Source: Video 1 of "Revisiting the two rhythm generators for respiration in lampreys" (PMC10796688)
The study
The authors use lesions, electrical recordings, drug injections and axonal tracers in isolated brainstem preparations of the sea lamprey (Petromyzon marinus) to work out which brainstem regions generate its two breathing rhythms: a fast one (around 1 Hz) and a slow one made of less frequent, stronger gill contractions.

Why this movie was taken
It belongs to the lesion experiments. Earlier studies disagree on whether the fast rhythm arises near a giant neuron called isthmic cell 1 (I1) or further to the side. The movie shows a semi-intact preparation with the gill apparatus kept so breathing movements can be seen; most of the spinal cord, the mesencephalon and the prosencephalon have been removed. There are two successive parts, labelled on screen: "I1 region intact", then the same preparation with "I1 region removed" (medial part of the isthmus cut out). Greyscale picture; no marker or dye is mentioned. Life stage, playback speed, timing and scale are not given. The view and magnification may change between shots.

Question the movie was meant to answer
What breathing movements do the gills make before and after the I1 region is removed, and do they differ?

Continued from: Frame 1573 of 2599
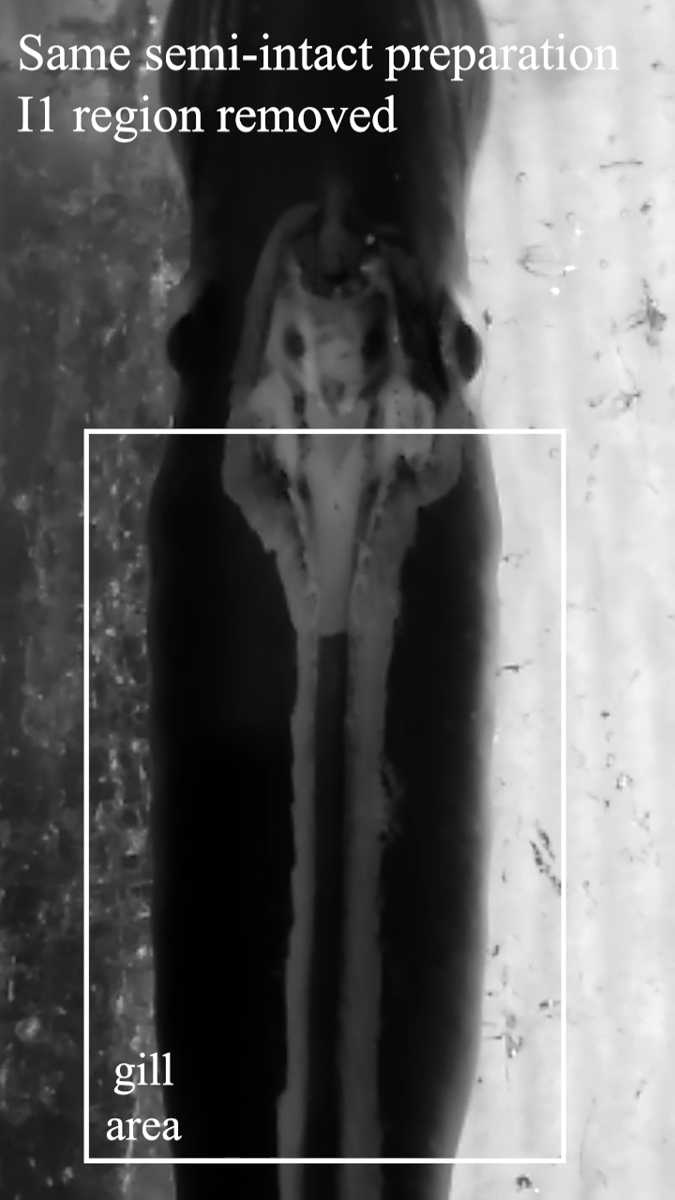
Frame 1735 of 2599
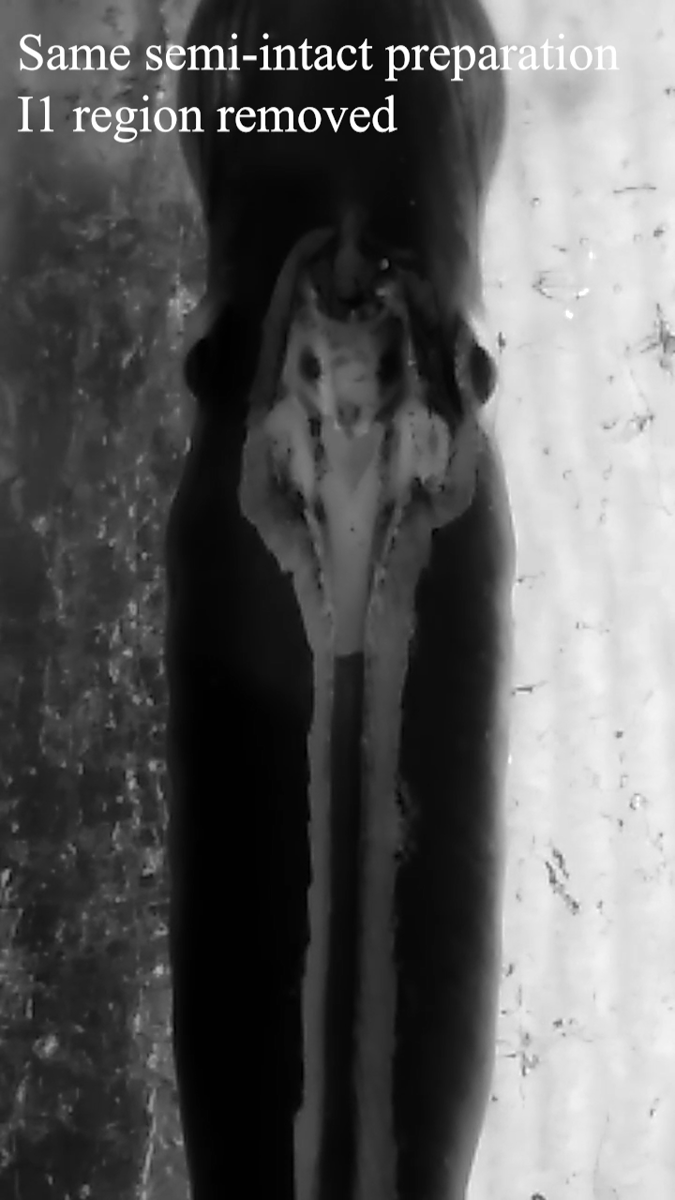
Without the medial isthmus, the hindbrain sustains a regular fast rhythm. About nine shallow compressions pass, roughly one every 18 frames: the bulge behind the eye flattens, both branchial walls come in by up to about 1% of body width each, and both recoil while the eyes keep their spacing. The slow, steady drift of the view does not produce this, because it moves the background too.

The breaths are spaced more widely than the 12 or so frames seen with I1 present. They also involve only the front part of the gill region, whereas the intact compressions reached much farther back. If both parts play at the same speed, the lesion or the surgery has slowed the rhythm by about a third, and recruitment of the rear gills may be weaker. Loss of excitation from the isthmus, damage to nearby medial fibres, and simple surgical depression could all do this; altered pose and lighting could also hide movement at the rear.

No strong contraction or struggling interrupts the series. A rhythm that keeps going without the I1 cells cannot depend on them, which favours a generator in the remaining hindbrain.

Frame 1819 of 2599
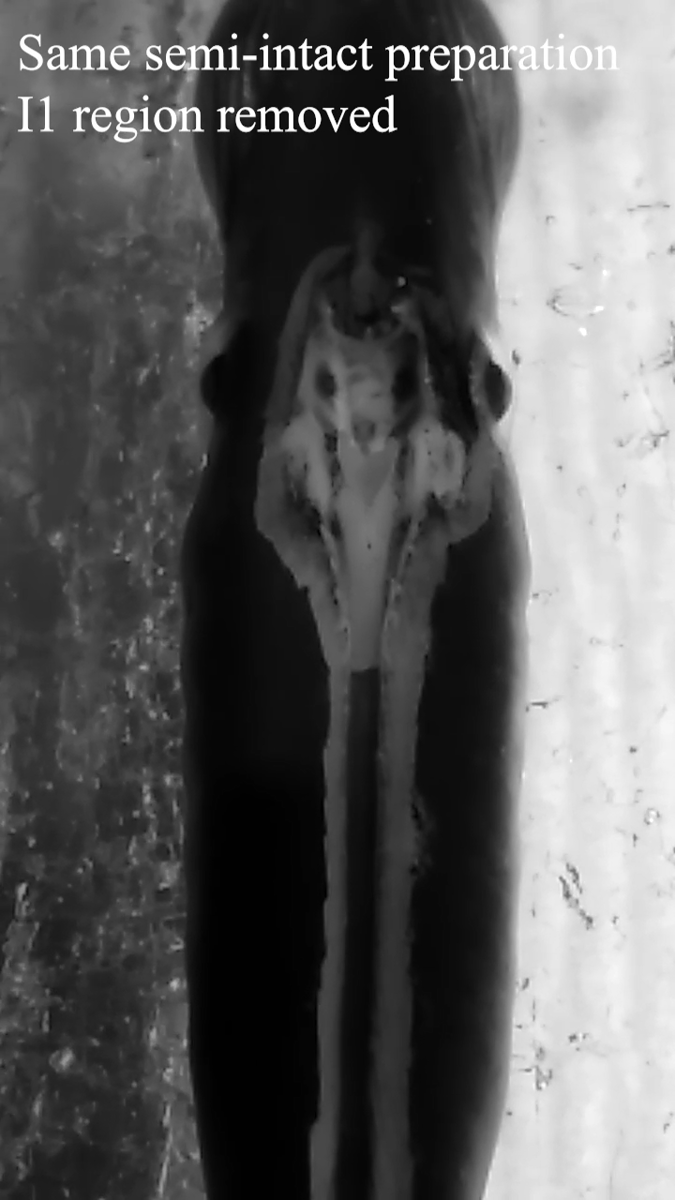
The fast rhythm continues without the medial isthmus. Four more shallow breaths occur, at about frames 1746, 1766, 1781 and 1801, so the spacing stays near 18 frames. Each one flattens the flanks behind the eyes and is followed by recoil, while the rear of the gill region hardly changes, as in the previous stretch.

The head and trunk remain in line and no contraction exceeds these shallow breaths, so the slow rhythm and struggling are absent. Drift of the view carries animal and background together and does not account for the breaths. The steadiness over more than a dozen cycles suggests that the remaining generator is running on its own, not firing occasionally after the cut.

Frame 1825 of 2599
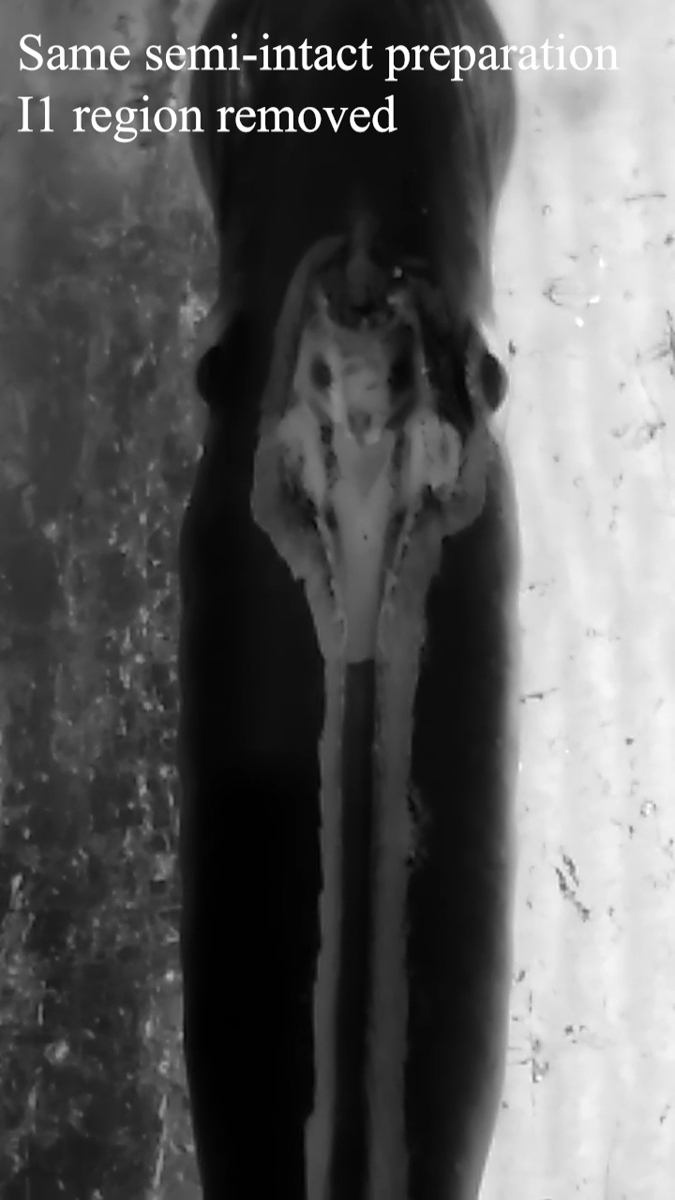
The hindbrain drives another fast breath without the medial isthmus. Within a few frames both branchial walls draw slightly toward the midline while the eyes keep their spacing, about 25 frames after the previous breath and to a depth ordinary for this series. Vagal bursts reaching both sides together would narrow the front of the branchial basket this way and push water out of the gill pores.

The preparation slides forward at the same time, but the background marks shift with it by nearly the same amount. The slide is therefore movement of the view or dish rather than a push from the gills, and it does not make this a stronger contraction. The head and trunk stay straight, with no sign of struggling.

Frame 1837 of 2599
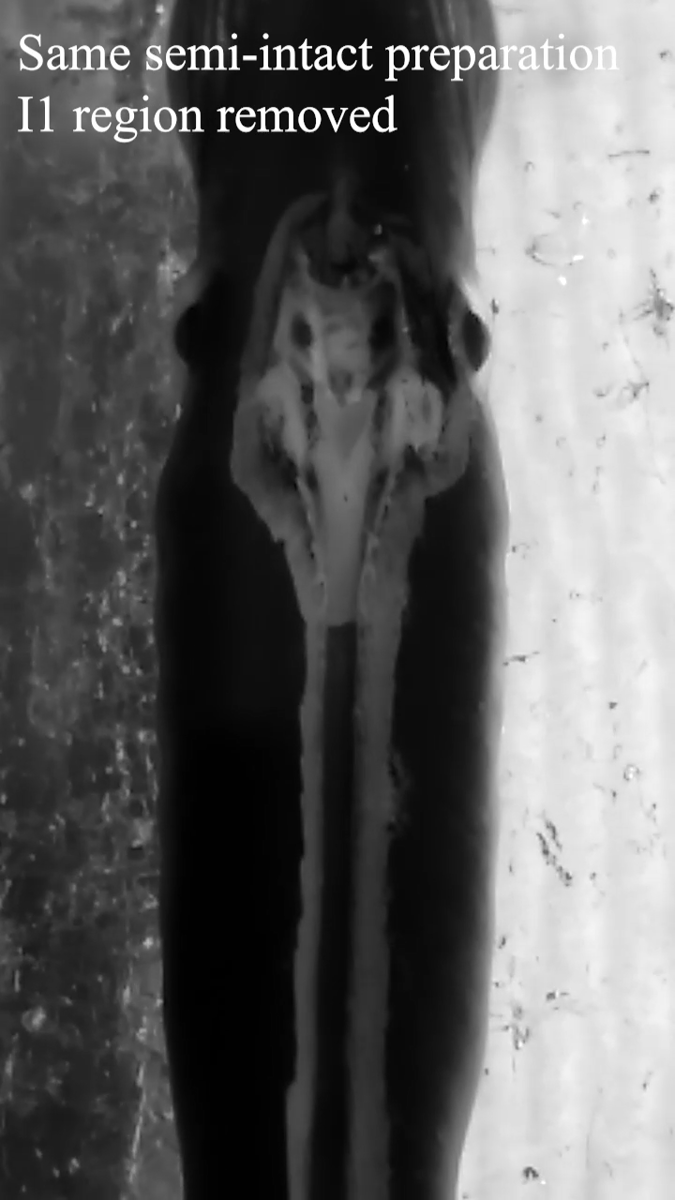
The gills re-expand after the last compression, without the medial isthmus. Within about 10 frames the flanks behind the eyes bulge outward again as elastic branchial cartilage draws water back into the pouches. Compression followed promptly by recoil fits one more brief burst of the vagal motoneurons, in a fast series that has run since the start of this shot.

The wall returns only to its usual expanded position. The forward slide goes on, shared by the eyes, hindbrain and background marks, and any slight widening of the whole head and body with it is a change of view. The head and trunk stay straight.

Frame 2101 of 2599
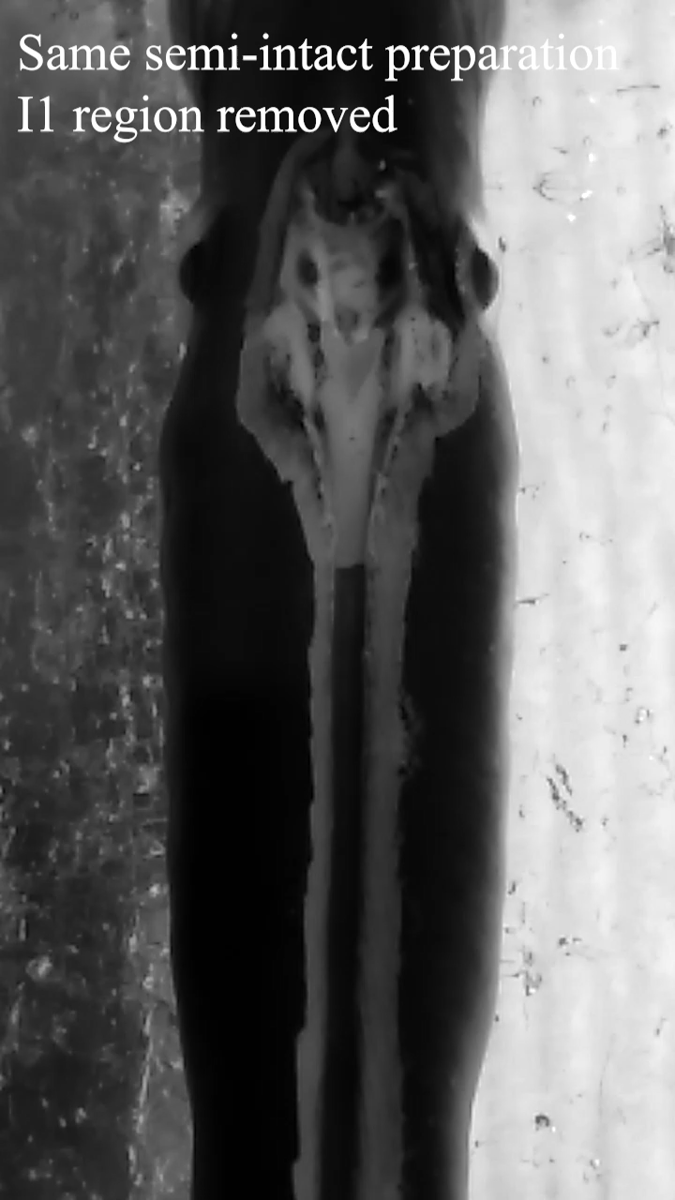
The hindbrain, without its medial isthmus, goes on producing shallow fast breaths. The flanks behind the eyes draw in and recoil at about frames 1846, 1876, 1896 and 1916, then at about 1971, 2001, 2036 and 2071, while the eyes keep their spacing. The forward slide ends early in the interval and is shared by the background, so it is not muscle-driven.

The visible breaths become sparser in the second half, with gaps of 30 to 55 frames instead of about 18. The generator may be slowing or skipping cycles, as an isolated circuit with reduced excitation might. Each compression is very brief, however, so some could also fall between the views.

No forceful slow-rhythm contraction and no struggling occur. Rhythm persists, but less evenly than before the cut.

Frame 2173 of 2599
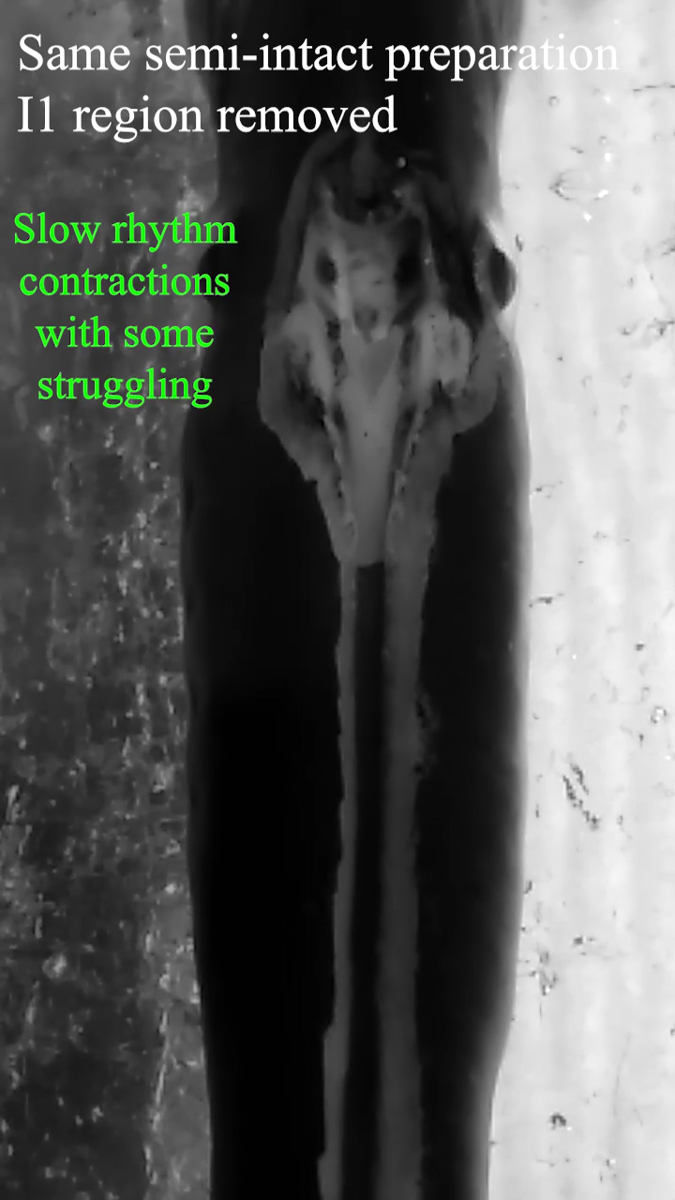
Without the medial isthmus, the hindbrain breaks off shallow fast breathing with a strong slow-rhythm contraction. Two ordinary breaths come first, at about frames 2106 and 2131. Then, at about 2166, just as the authors' label names slow-rhythm contractions with some struggling, both branchial walls close in abruptly and narrow the gill region by about 7%. The inward movement of the front wall is two to three times that of the fast breaths, and it reaches much farther back along the gills. By the end of the interval the walls have already partly re-expanded.

Probably many more vagal motoneurons fire together on both sides, compressing the whole branchial basket, so the cut has abolished neither bilateral output nor strong drive. The hindbrain shifts slightly to one side against the background as the walls loosen, which may be the first sign of the labelled struggling.

Slow contractions without I1 fit a separate, more caudal generator, as other lamprey work suggests.

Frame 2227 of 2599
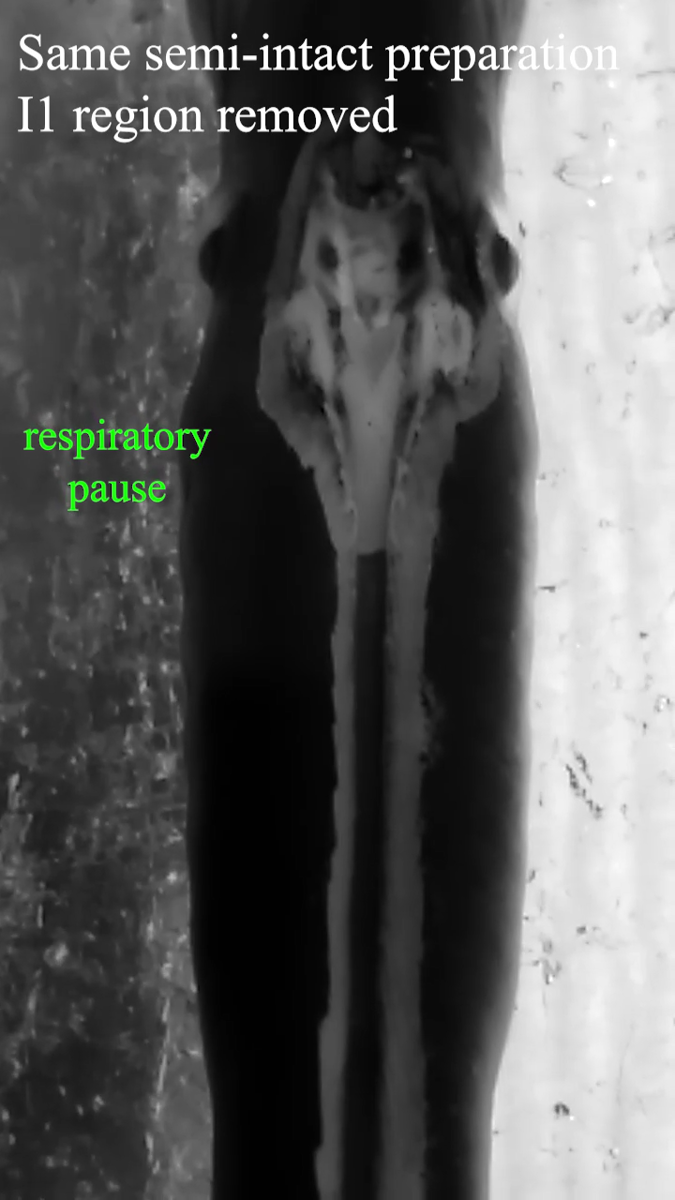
Without the medial isthmus, the hindbrain completes a cluster of strong bilateral gill contractions. After the first one, the branchial walls close in again at about frame 2181 and a third time at about 2191–2201, with partial re-expansion between. Each narrows the gill region by roughly 7–9%, and the last is held longest. The slow-rhythm event is therefore a short series of vagal bursts rather than one prolonged squeeze.

The head end sways from side to side by about 2% of body width against the background, toward one side as the gills contract and the other as they release. Struggling therefore no longer rests on the label alone: head or anterior trunk muscle is probably recruited with each breath.

From about 2206 the walls spring most of the way out, then creep toward their previous width without clearly exceeding it, as elastic cartilage refilling the pouches would do. The authors then mark a respiratory pause, and no shallow breath is seen in it so far. Because fast breathing was present until just before the contractions, the slow circuit may be inhibiting the fast generator.

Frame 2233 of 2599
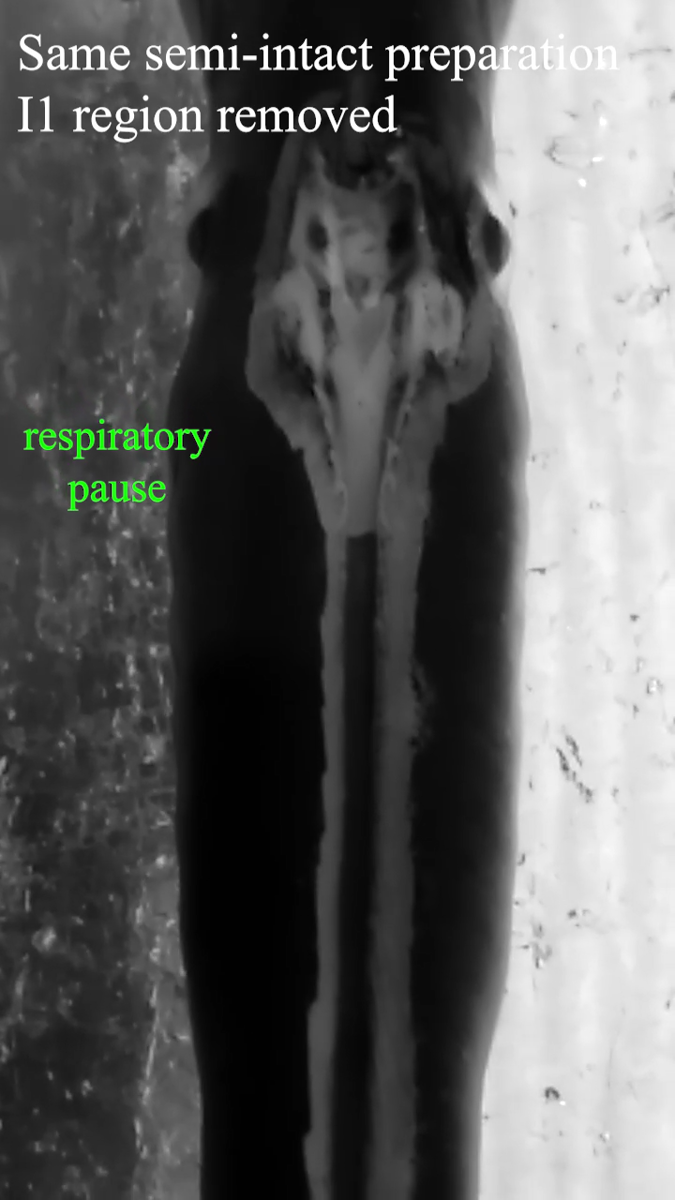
The gills stay expanded without the medial isthmus, consistent with the respiratory pause the authors mark. The branchial walls keep the same separation, the flanks still bulge behind the eyes, and the head and trunk stay straight, so neither a breath nor renewed struggling is visible.

The preparation jumps forward and sideways almost at once. Eyes, hindbrain, cut midline channel and background marks shift by about the same amount, so a jolt of the dish or camera is far likelier than a gill-muscle burst.

With the gill muscles probably relaxed, elastic branchial cartilage would hold the pouches open. More than 20 frames have now passed since the strong contractions ended, longer than the usual gap of about 18 between fast breaths in the early post-lesion series. That is consistent with the fast generator being held back, although one longer cycle would look the same. The silence follows the slow event and is not loss of the rhythm, because fast breaths preceded it after the same lesion.

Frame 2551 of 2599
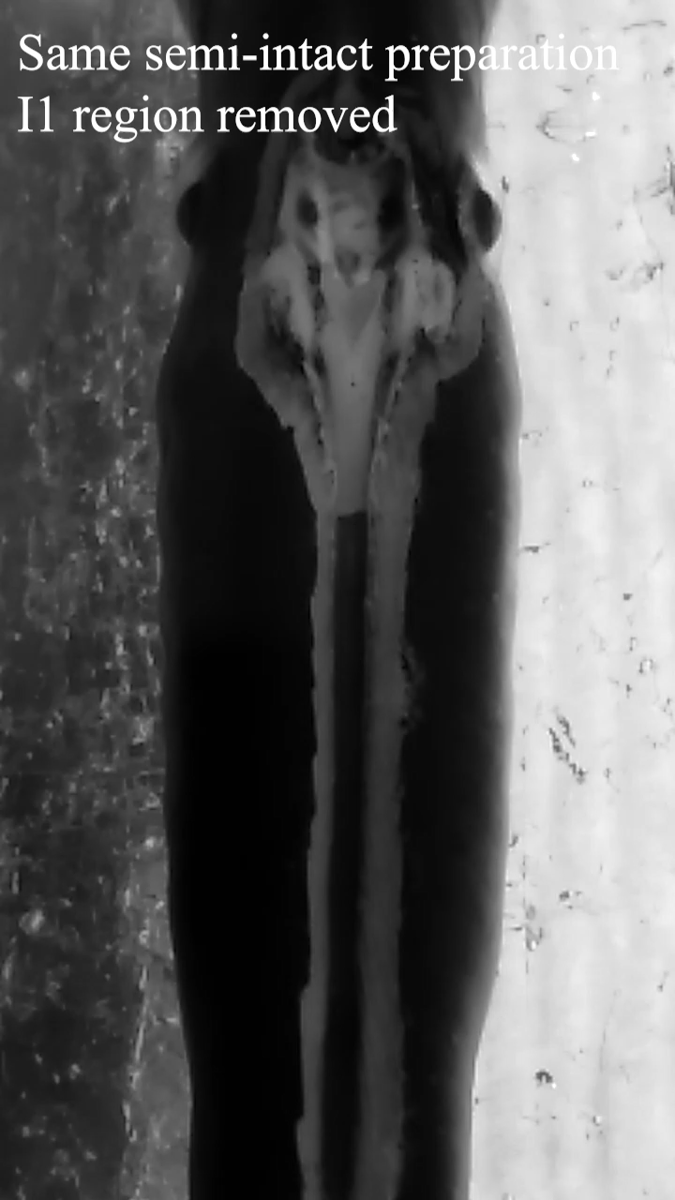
The hindbrain stays silent for a long pause and then resumes regular fast breathing without its medial isthmus. The branchial walls hold still and expanded until about frame 2306, so the pause lasts about 100 frames from the end of the strong contractions, or five to six fast cycles. That is more than twice the pause seen after the struggling event with I1 intact. The authors' label names the fast rhythm slightly before the first compression.

From then on the flanks behind the eyes draw in and recoil again and again, about every 18 frames. Over the first few breaths the compressions deepen until the front wall moves inward by about as much as the deepest earlier breaths. This is direct evidence that neither I1 nor its immediate neighbours are needed for the rhythm. As earlier after the cut, the movement stays in the front of the gill region and the spacing is longer than with I1 present.

The surviving lateral tissue, probably including the paratrigeminal respiratory group, could be re-exciting the vagal motoneurons as inhibition from the slow event wears off. A more caudal source is not excluded.

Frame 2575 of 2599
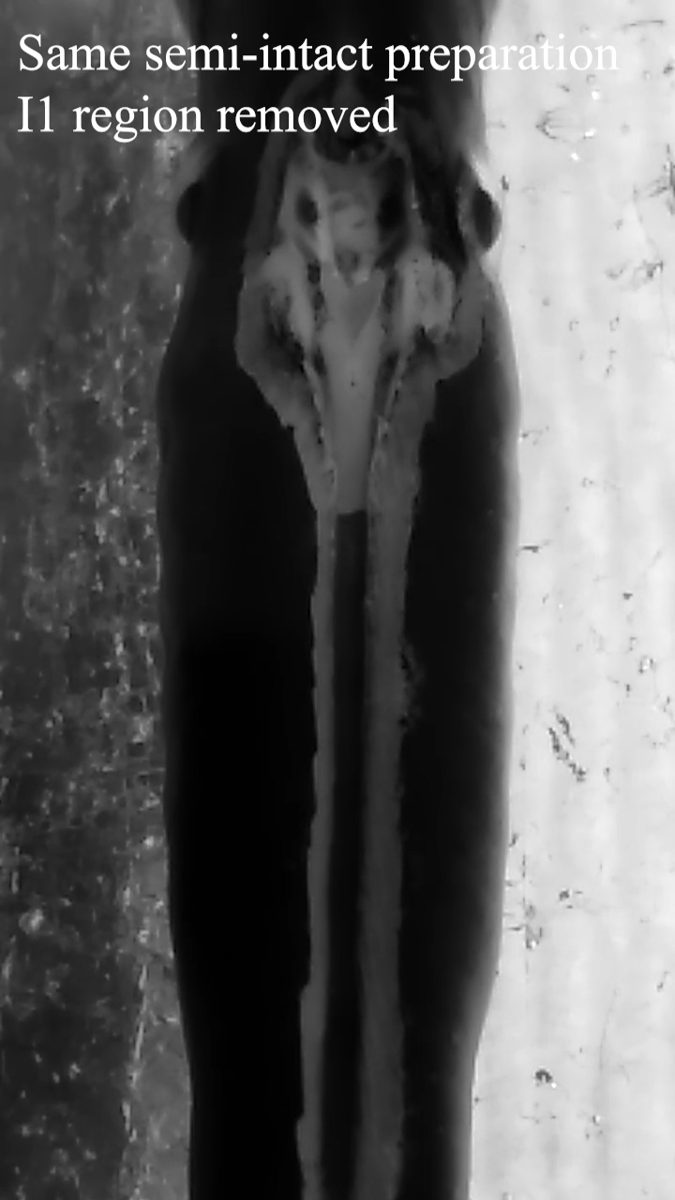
The fast rhythm continues without the medial isthmus. A weak dip of the flanks behind the eyes at about frame 2556 is followed by a clear one at about 2571, so the spacing again fits a cycle of 15 to 18 frames, with the gills expanded in between. The hindbrain, eyes and background marks hold their places, so this is gill movement rather than drift. The weak dip may only be a breath caught off its peak.

No forceful slow-rhythm contraction and no struggling occur. The movement itself now supports survival of fast breathing without I1, in agreement with the authors' label. A generator in the remaining lateral tissue would explain it, although nothing here locates it.

